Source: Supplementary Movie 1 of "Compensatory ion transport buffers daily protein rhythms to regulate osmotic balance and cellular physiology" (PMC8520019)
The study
The authors use cultured mouse fibroblasts and heart cells, kept in constant conditions after their body clocks are aligned by daily temperature cycles, to ask whether the make-up of the cytosol changes over the circadian day and how cells cope.

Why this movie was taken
Inert quantum dots (about 20 nm), delivered into wild-type fibroblasts (cardiac, per the matching figure), serve as probes of crowding in the cytosol. The four panels, left to right, are dishes imaged 24, 36, 48 and 60 h after the last medium change, 12 h apart. White spots on black are quantum dots (spinning disk confocal, acquired at 62.5 frames per second). Coloured lines on white are their tracks, coloured by effective diffusion coefficient from 0 (blue) to 0.43 µm²/s (red). The printed clock runs from 0 to 15 s. Scale bar probably 1 µm, as in the matching figure. A bar chart at far right gives mean ± SEM for the whole dataset; it is not part of the filmed cells.

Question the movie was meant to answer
Does the motion of quantum dots in the cytosol differ between times of the circadian cycle, and if so how?

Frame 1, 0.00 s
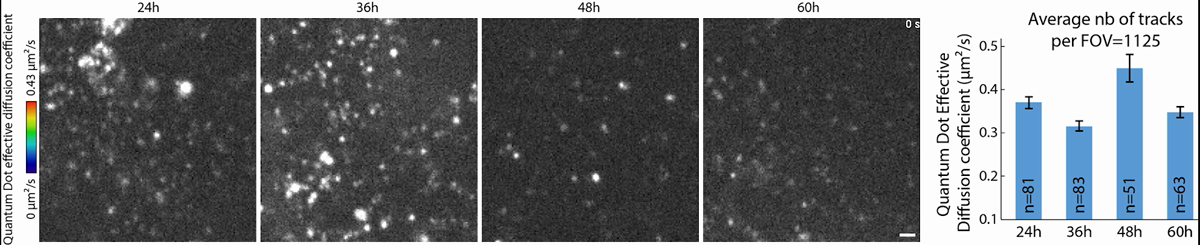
The cytosol of these fibroblasts is a dense solution of proteins, ribosomes and RNA, threaded by cytoskeleton and organelle membranes. A quantum dot about 20 nm across, near ribosome size, should be jostled by thermal motion and by active stirring from motors, and held back by crowding. In water it would diffuse at over 20 µm²/s, some fifty times the top of this scale. That gap may be partly hindrance and partly selection: in COS-7 cells, imaging every 2.4 ms found fast quantum dots at about 10 µm²/s alongside slow ones at 0.06 µm²/s, probably held in cortical actin, and slower imaging missed the fast ones (PMC5364406). At 16 ms per image such a fast dot would jump about 0.8 µm, so tracks here may sample mainly the slower dots. In other work, the clock influences protein synthesis and degradation (PMC8660647); if soluble protein rises and falls over the day, dot mobility might follow, unless cells compensate by moving ions and water. Dishes 12 h apart sample two opposite clock phases twice.

At 0 s the cytosol holds dots in all four patches, each about 14 µm across if the bar is 1 µm, but no motion can be read yet. The 36 h patch contains many bright dots, the 48 h patch a sparse, well-separated set, and the 60 h patch mostly faint ones, differences that probably reflect loading and focus rather than crowding. The bright cluster at 24 h may be aggregated dots or dots trapped in endosomes, which would report poorly on free cytosol. The dataset averages are lower at 36 and 60 h than at 24 and 48 h, so the tracks can be compared with that pattern.

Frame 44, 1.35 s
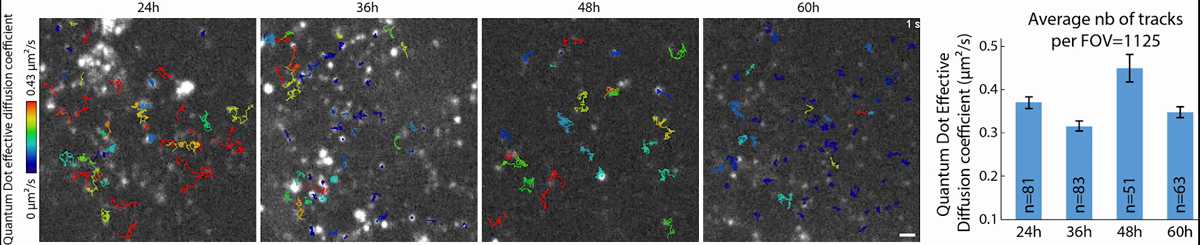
The cytosol lets many dots roam in the 24 and 48 h patches but leaves most of them nearly in place in the 36 and 60 h patches. Averaged over drawn path, the displayed coefficient is about 0.27 µm²/s at 24 h, 0.16 at 36 h, 0.22 at 48 h and 0.08 at 60 h. Many 24 h tracks are at the top of the scale and wander a micrometre or more within a second; 48 h gives a mix of middling and fast ones. Most 60 h tracks stay compact and near zero, as do many at 36 h, though a faster group moves along one side of that patch. The paths double back without a shared direction, which fits random jostling better than flow or motor-driven transport.

Mobility also varies within a patch: at 24 h, slow dots sit close to far-ranging ones and are typically about 1.7 times brighter. Some are therefore probably clumped, though others may be bound or caged by membranes or cytoskeleton, so crowding alone need not explain them. The brightest cluster at 24 h carries almost no tracks, so the largest clumps are probably left out of the measurement. The 24 h patch looks faster than the 48 h one, opposite to the averages, so single patches are only a rough guide to phase.

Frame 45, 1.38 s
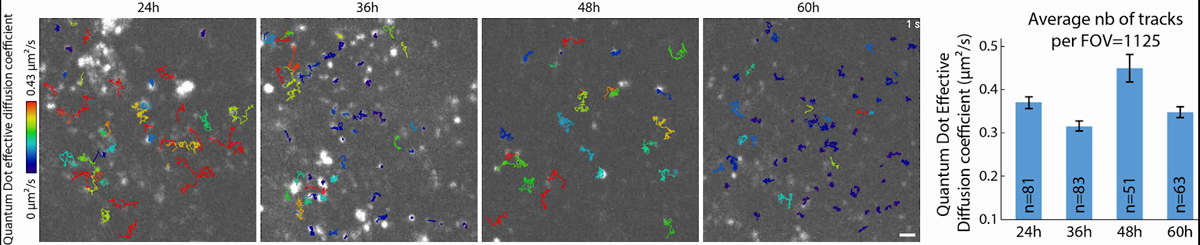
The cytosol's contrast between the patches holds over these 0.03 s while the dots keep moving through it. Far-ranging dots still mark the 24 h patch, a mix the 48 h one, and most dots at 36 and 60 h stay nearly in place. No circadian change could show on this timescale, because the clock contrast lies between dishes imaged 12 h apart, not within a recording.

The steps fit the dots' own pace. A fast dot near the middle of the 24 h patch advances about 0.3 µm, close to the 0.2 µm expected at the top of the scale, while slow dots add too little to see. Bright dots look paler because the background is being lightened on the display, so this is not evidence of release from a cluster.

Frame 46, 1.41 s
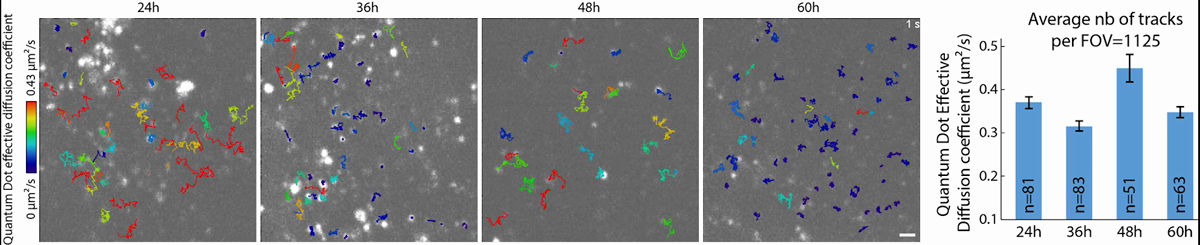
The cytosol goes on releasing the fast dots and holding the slow ones near their places, one more step along. The fast dot near the middle of the 24 h patch moves on by about a quarter of a micrometre, and a fast dot in the 48 h patch begins to leave the edge of a middling dot's tangle. Most dots at 36 and 60 h remain compact, and the faster group along one side of the 36 h patch persists, so that patch still does not look uniform to the probes.

The unchanged diffusion values are weak evidence of stable crowding, because each coefficient is probably calculated from a whole track and would barely respond to one or two more steps. The new steps are the live evidence, and they show no patch speeding up or slowing.

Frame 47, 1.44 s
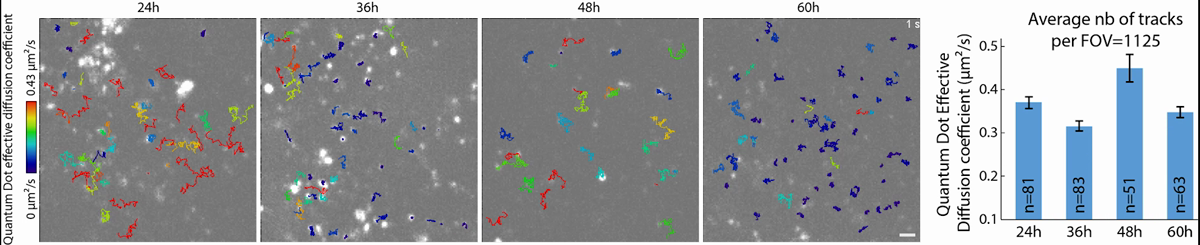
The cytosol of the 24 and 48 h patches each shows another fast dot: in this 0.03 s a new track starts in the sparse lower middle of the 24 h patch and another near one edge of the 48 h patch. Both carry a top-of-scale coefficient from their first step, which no single step could measure, so the value must describe the whole track to come. Dots in the 36 and 60 h patches stay compact.

The top of the scale is better read as a minimum than as a value, because the 48 h dataset average, about 0.45 µm²/s, already exceeds 0.43. The fastest dots may therefore be freer than their tracks suggest, and the 24 and 48 h patches cannot be ranked by how many tracks reach the top. The contrast with the compact tracks at 36 and 60 h is less affected.

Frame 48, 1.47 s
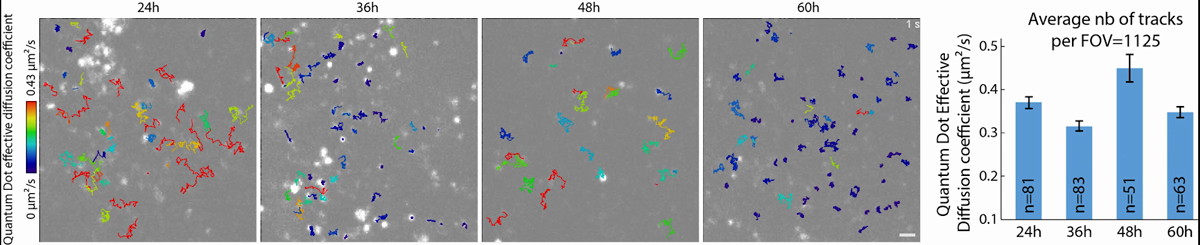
The cytosol keeps its hold on the slow dots while the fast ones move on. The fast dot near the middle of the 24 h patch adds about a third of a micrometre, and the 48 h dot draws further out of the middling tangle, leaving a path that points away from it. Slow dots at 36 and 60 h change little in one step.

The 60 h patch is not typical of its time point. Most of its dots sit near zero, yet the 60 h dataset averages about 0.35 µm²/s, close to the 24 h average of about 0.37, and their error bars nearly meet. This patch may be unusually slow, or a fast minority may raise the average. The dataset therefore suggests a modest daily change in mobility, clearest between 36 and 48 h, rather than a cytosol that switches between free and nearly immobile.

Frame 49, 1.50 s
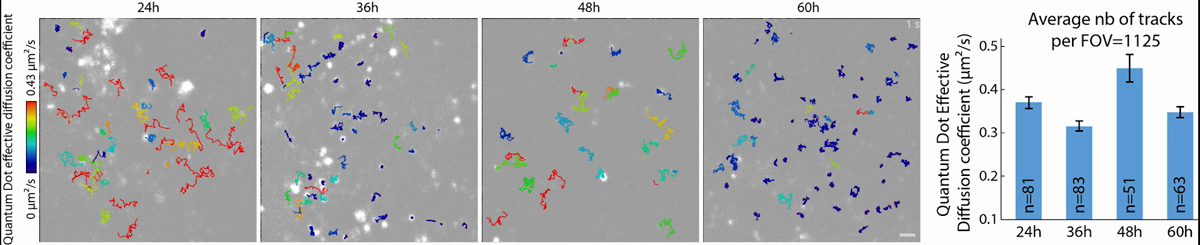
The cytosol offers little resistance to the fast dot near the middle of the 24 h patch, which covers about half a micrometre in this 0.03 s, roughly twice the step expected at the top of the scale. The 48 h dot also moves on, and most dots at 36 and 60 h keep compact tracks, with the faster group along one side of the 36 h patch still present.

A compact track cannot by itself separate caging from slow but free diffusion. A dot diffusing at only 0.03 µm²/s would be expected to wander about 0.4 µm in 1.5 s, so it too would leave a small tangle. Caging by membranes or cytoskeleton should make displacement level off with time, whereas uniformly greater crowding should slow the dot but let it keep spreading. One step is too short to decide between them.

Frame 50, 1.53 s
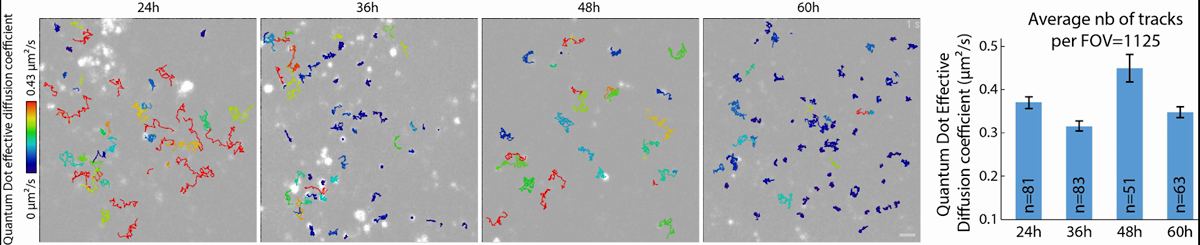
The cytosol of the 24 h patch lets its central fast dot finish a run of about 1.7 µm in the 0.2 s since 1.35 s. A dot at 0.43 µm²/s would typically cover about 0.6 µm in that time and almost never this far, so this one is probably diffusing well above the scale, or was briefly pushed. Dots at 36 and 60 h remain compact and 48 h stays mixed.

Paths that double back argue against steady flow or directed hauling, but not against motors, because actomyosin can shake the cytosol in random directions. In HeLa cells, synthetic condensates slow when ATP is removed or actomyosin is frozen (PMC10541124), though they are larger than these dots, and smaller probes may feel such stirring less. An effective diffusion coefficient can therefore mix crowding with metabolic stirring. A clock-driven change in either could shift the averages between 36 and 48 h, and these tracks alone cannot separate them.

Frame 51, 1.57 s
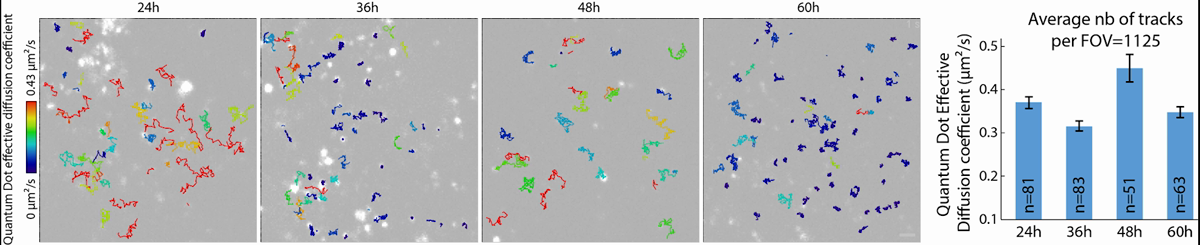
The cytosol of the 24 h patch admits another fast dot, whose track begins below the fast region in space where no dot had yet been followed. Elsewhere the dots keep adding steps, with 48 h mixed and most 36 and 60 h dots compact.

The greying background and paling dots are a fade in the display, not blinking or focus drift. The probes have not stopped: tracks lengthen in all four patches as their dots pale, so the motion remains a live report on the cytosol.

The coefficients still carry the comparison between patches, since they account for elapsed time. They summarise how freely each cytosol let its probes move, not when any dot sped up or slowed.

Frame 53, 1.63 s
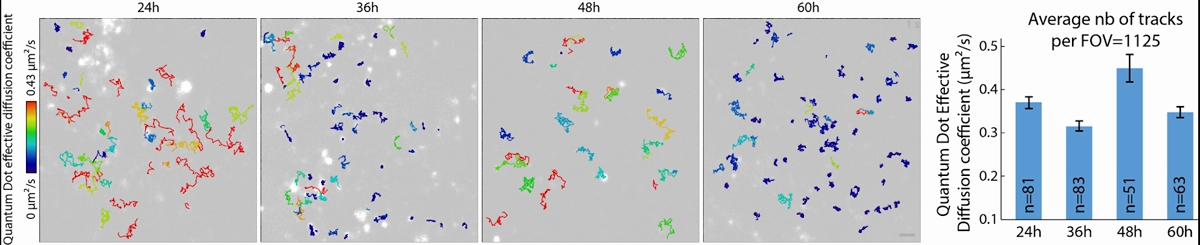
The cytosol of the 24 and 48 h patches goes on passing fast dots, which lengthen several tracks over these 0.06 s: the newest 24 h ones spread into sparse space, and at 48 h a middling dot starts a path beside an older track. At 36 and 60 h additions are shorter and mostly slow.

Each patch covers only about 14 µm if the bar is 1 µm, part of a spread fibroblast, and holds far fewer tracks than the dataset's average of 1,125 per field. Where the patch lies could therefore matter as much as clock phase. In COS-7 cells, quantum dots in the actin-rich cortex diffuse far more slowly than those a micrometre deeper (PMC5364406). The mostly slow 60 h patch may reflect such a local environment, or its own crowding, and the mixed mobility at 36 h suggests that such differences can occur within micrometres. The dataset averages, pooling many more tracks, are the safer guide to circadian change.

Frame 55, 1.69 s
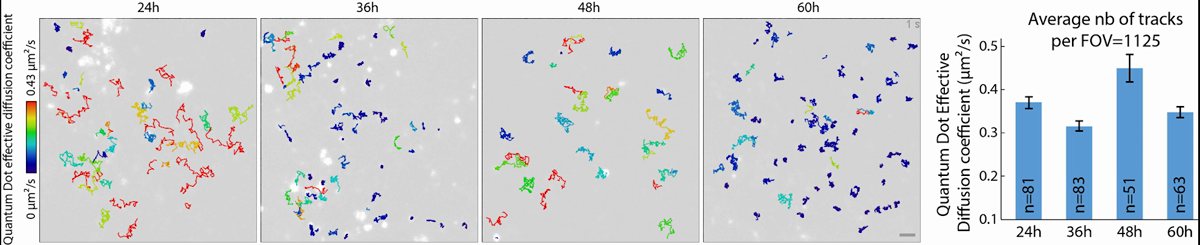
The cytosol keeps sorting the probes as before while they move: at 24 h a fast dot has crossed about 0.8 µm in the last 0.3 s and the newest one below the mesh trails further, at 48 h the recently found fast dot runs along the patch edge, and 36 and 60 h gain mostly short, slow pieces.

The tracks now span about 1.7 s of a 15 s recording, which may partly explain why they fall so far short of 1,125 per field.

The path sizes make physical sense for that time. A dot at 0.43 µm²/s should typically move about 1.7 µm in 1.7 s, and one at 0.05 µm²/s about 0.6 µm, broadly matching the micrometre-scale wanders and the small tangles. Ordinary diffusion at different rates could therefore produce both, without cages or directed transport, although so short a sample cannot exclude either.

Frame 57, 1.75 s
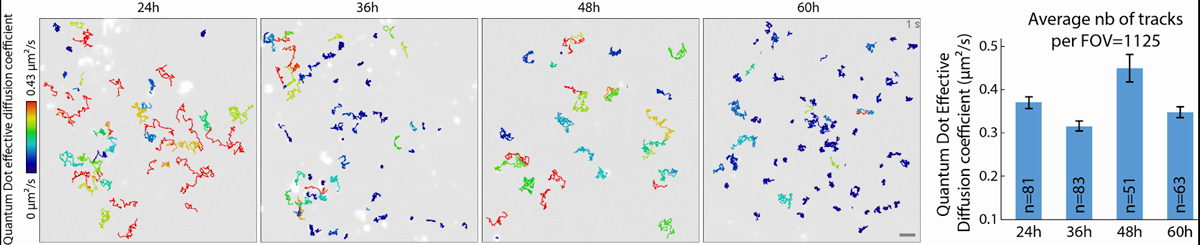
The cytosol lets the newest fast dots keep travelling: below the mesh at 24 h one has gone about 0.6 µm in 0.2 s, and at 48 h another has gone a similar distance in 0.3 s, both close to what the top of the scale predicts. Dots at 36 and 60 h add short steps.

The averages are worth weighing against these patches. Mobility falls, rises and falls again across the 12 h steps, as a daily rhythm would predict, but 48 h exceeds 24 h by about 0.08 µm²/s despite a nominally matching phase, more than 24 h exceeds 60 h (about 0.02). Some of the variation is therefore probably drift with time since the medium change, or differences between dishes.

The largest contrast, about 1.4-fold between 36 and 48 h, need not require a large change in composition. Viscosity rises steeply with macromolecule concentration in crowded solutions, so a modest daily swing in soluble protein could be enough; a circadian review puts it at 20 to 30% (PMC8660647). The tracks do not measure protein.

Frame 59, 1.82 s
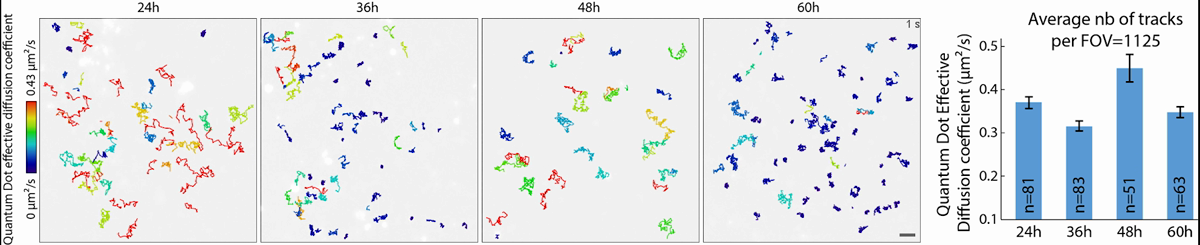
The cytosol shows no change in its order over this 0.07 s, with dots still fastest at 24 h, mixed at 48 h and mostly slow at 36 and 60 h. Fast dots at 24 and 48 h lengthen their paths by a few tenths of a micrometre while the last traces of the dots themselves fade from the display.

What these tracks say about the cytosol depends on probe size. Ribosomes act as crowders, and lowering their number by inhibiting mTORC1 makes the cytoplasm more fluid (PMC11472293); small molecules can slip between such large crowders while particles of their own size cannot (PMC10541124). A daily swing felt by 20 nm dots could therefore reflect ribosomes and other large assemblies as well as soluble protein. It would probably matter most for the movement of similarly large complexes, while ions and metabolites might diffuse almost unchanged. The tracks cannot show which crowder is responsible; that would need probes of several sizes or direct measurements of cytosolic composition.

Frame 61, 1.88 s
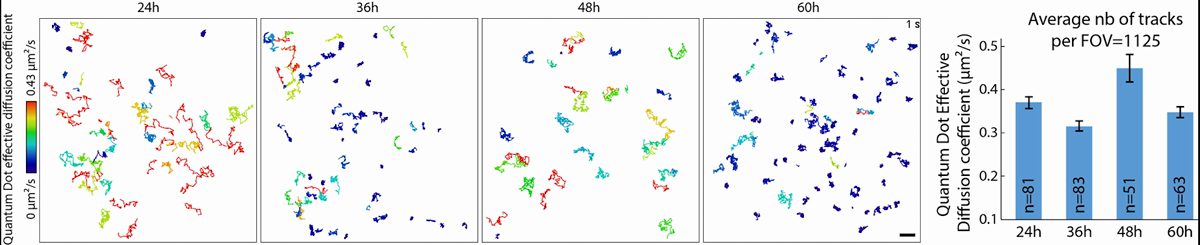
The cytosol's slow dots are still spreading. Since 1.35 s the median span of tracks at 36 and 60 h has grown from about 0.46 to 0.6 µm, roughly what unrestricted slow diffusion would give, although touching tracks inflate this a little. That argues against tight cages for most of them over this half second. The dots have now faded out of the display, leaving only their growing paths.

The spread within each patch stands out. At 36 h, and to a lesser extent at 24 h, near-zero tracks lie within a few micrometres of tracks close to the top of the scale. Chance scatter between short tracks would blur the values, but in fission yeast it explained only about half of the track-to-track variation for 40 nm particles (PMC10027447), so one evenly crowded fluid is unlikely to explain both. The dots probably include free, bound or clumped, and locally hindered ones.

That gives two routes to the roughly 1.4-fold difference in averages between 36 and 48 h. The cytosol could slow every free dot modestly, or the clock phase could change the fraction of dots that are held. Uniform crowding would shift the whole distribution of coefficients, while more trapping would mainly enlarge its slow end. The averages alone cannot separate these.

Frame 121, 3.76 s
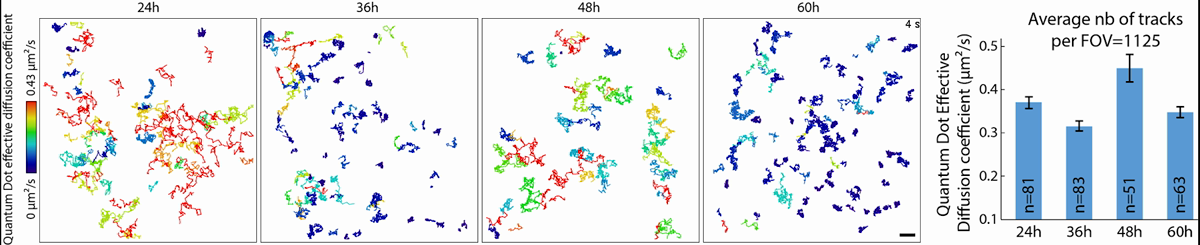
The cytosol separates its probes into roamers and near-stationary dots more plainly as tracks accumulate. As the clock runs from 1 to 4 s, fast dots in the 24 h patch weave a dense mesh through one region, and the 48 h patch gains fast and middling paths. In the 36 and 60 h patches most additions are slow, though a few middling or fast dots appear. The paths lengthen without a break from the first second, so the patterns come from one continuous stretch of motion.

Several 60 h tangles thicken more than they spread, while a few creep sideways. That leans towards tethering or caging for some dots, but a dot at 0.03 µm²/s would typically move only about 0.6 µm in 3 s, so slow free diffusion remains possible.

Fast dots probably leave the focal plane sooner and may return as new tracks, whereas a held dot gives one long track. Track averages could therefore overcount mobile dots.

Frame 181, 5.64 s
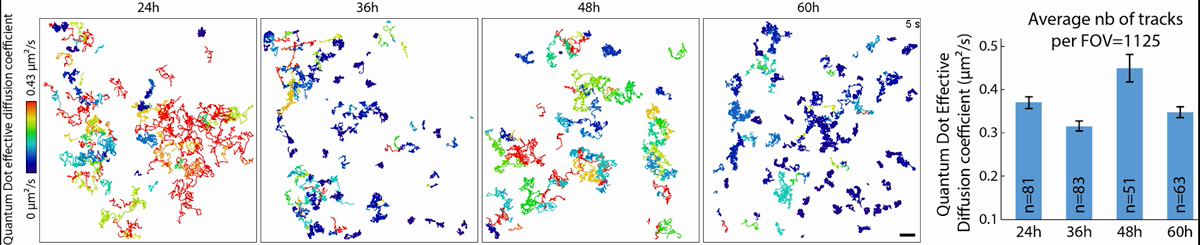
The cytosol lets fast and slow probes share the same small region. In the 48 h patch, a slow dot builds its path over one left by a fast dot, and another slow one starts beside a long, middling track. Two fast dots also enter a nearly empty gap, each ranging about 0.7 to 0.9 µm within 0.3 to 0.4 s, as their coefficient predicts, so that space was accessible even though few dots had been tracked there. This weakens position as the main cause of the spread and favours differences among the dots, such as clumping or binding, although dots at different depths within the optical section could seem to overlap.

At 24 h the fast mesh grows denser more than wider, while most additions at 36 and 60 h stay compact. Those regional contrasts persist as tracks accumulate, but they still come from single patches.

The newest fast paths carry a high coefficient from their first steps, which supports whole-track values, so a dot that switched between bound and free would be averaged.

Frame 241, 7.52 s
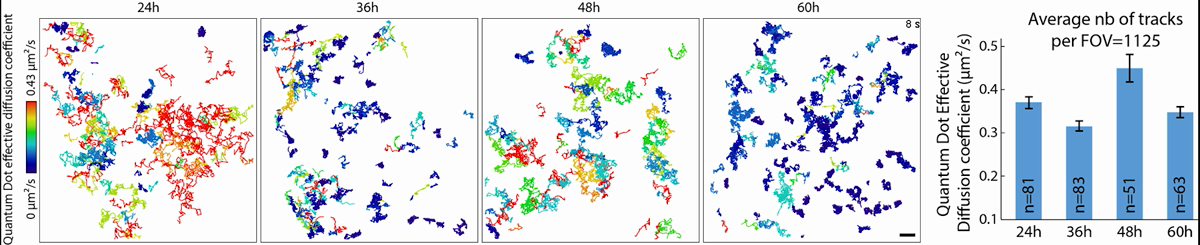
The cytosol of the 24 h patch lets a fast probe pass between two regions that had looked separate. As the clock runs from 5 to 8 s, a dot leaves the fast mesh, crosses the sparse gap and reaches the slower, mixed cluster about 1.7 µm away in about 0.7 s. Below it, a middling dot travels about 1.5 µm in a second, then lingers. Single long runs like these are expected among many random walkers, so they do not require motors.

The gap is therefore open to dots this size, and any barrier around the mesh is incomplete. Its fluid does not free every dot, however: a near-zero dot appears there and stays within about half a micrometre for over a second. That contrast favours binding, clumping or very local obstacles over one viscosity for the whole region.

At 36 and 60 h, additions remain mostly slow, with a few middling dots; 48 h stays mixed. The patch contrasts persist, but nothing here shows mobility changing with time.

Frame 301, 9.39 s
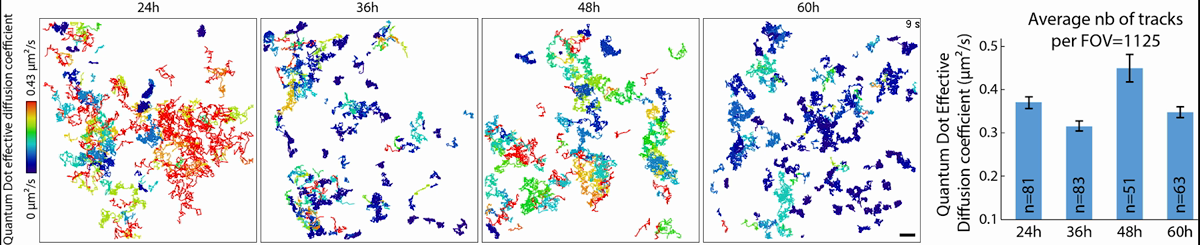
The cytosol of the 36 h patch lets some slow probes shift position while others stay put. As the clock runs from 8 to 9 s, one near-zero dot leaves its compact tangle and trails about 0.3 µm to one side over roughly a second. Free diffusion at about 0.02 µm²/s would cover that distance, so this dot is not rigidly tethered. It could also be leaving a loose cage, or riding on a drifting organelle or filament.

Nearby, a faster but still modest dot works through a cluster of slow tracks, then pushes more than half a micrometre into untracked space. The cluster is therefore not a sealed compartment, and its slow dots are probably held individually or are larger clumps, unless they lie at another depth.

Elsewhere the contrasts persist: the 24 h mesh fills in, 48 h stays mixed, and most 60 h additions thicken slow tangles. More sampling has not made the patches converge, but each still represents only one small region.

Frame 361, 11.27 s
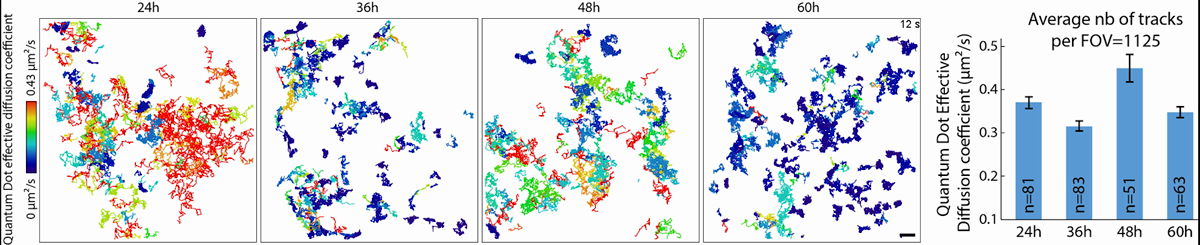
The cytosol between two columns of slower tracks in the 48 h patch is open to fast probes. As the clock runs from 9 to 12 s, fast paths extend across this sparse space, and one reaches the far column. Another fast dot threads among slow tracks in the nearer column. The columns are therefore probably not walled compartments, which extends what the 24 h gap showed to a second patch.

Part of the fast path builds a tangle only about a micrometre wide over roughly a second before it spreads toward the far column. At 0.43 µm²/s a dot should typically end up about 1.3 µm from its start in that time, so this is somewhat compact. It could be a loose, temporary corral of ER or actin, or simply chance. A single coefficient per track would hide such a pause.

Elsewhere, fast dots still dominate the 24 h mesh, and most additions at 36 and 60 h stay slow.

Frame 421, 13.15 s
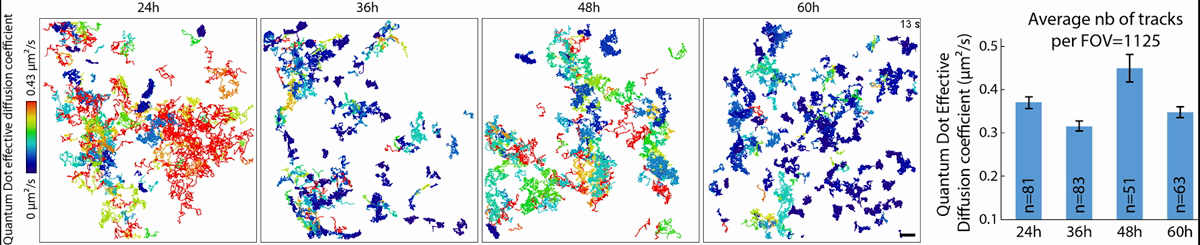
The cytosol beside the bright cluster in the 24 h patch, where few dots had been tracked, proves open to fast and middling probes. As the clock runs from 12 to 13 s, a fast dot covers roughly 1.5 µm there in about 0.6 s, while a middling dot beside it builds a tangle about a micrometre across. At a coefficient near 0.2 µm²/s, that tangle is about what free diffusion predicts, so it needs no cage. Few tracks therefore need not mean excluded space; dots may visit less often, be out of focus or, within the cluster itself, be too crowded or too clumped to follow.

A second track with a slightly higher coefficient starts where the middling path ends. It may be the same dot, picked up again after blinking. If so, repeat estimates differ only modestly, favouring real differences between slow and fast dots over chance scatter, though one pair is weak evidence.

At 36 and 60 h, most dots remain slow; 48 h stays mixed.

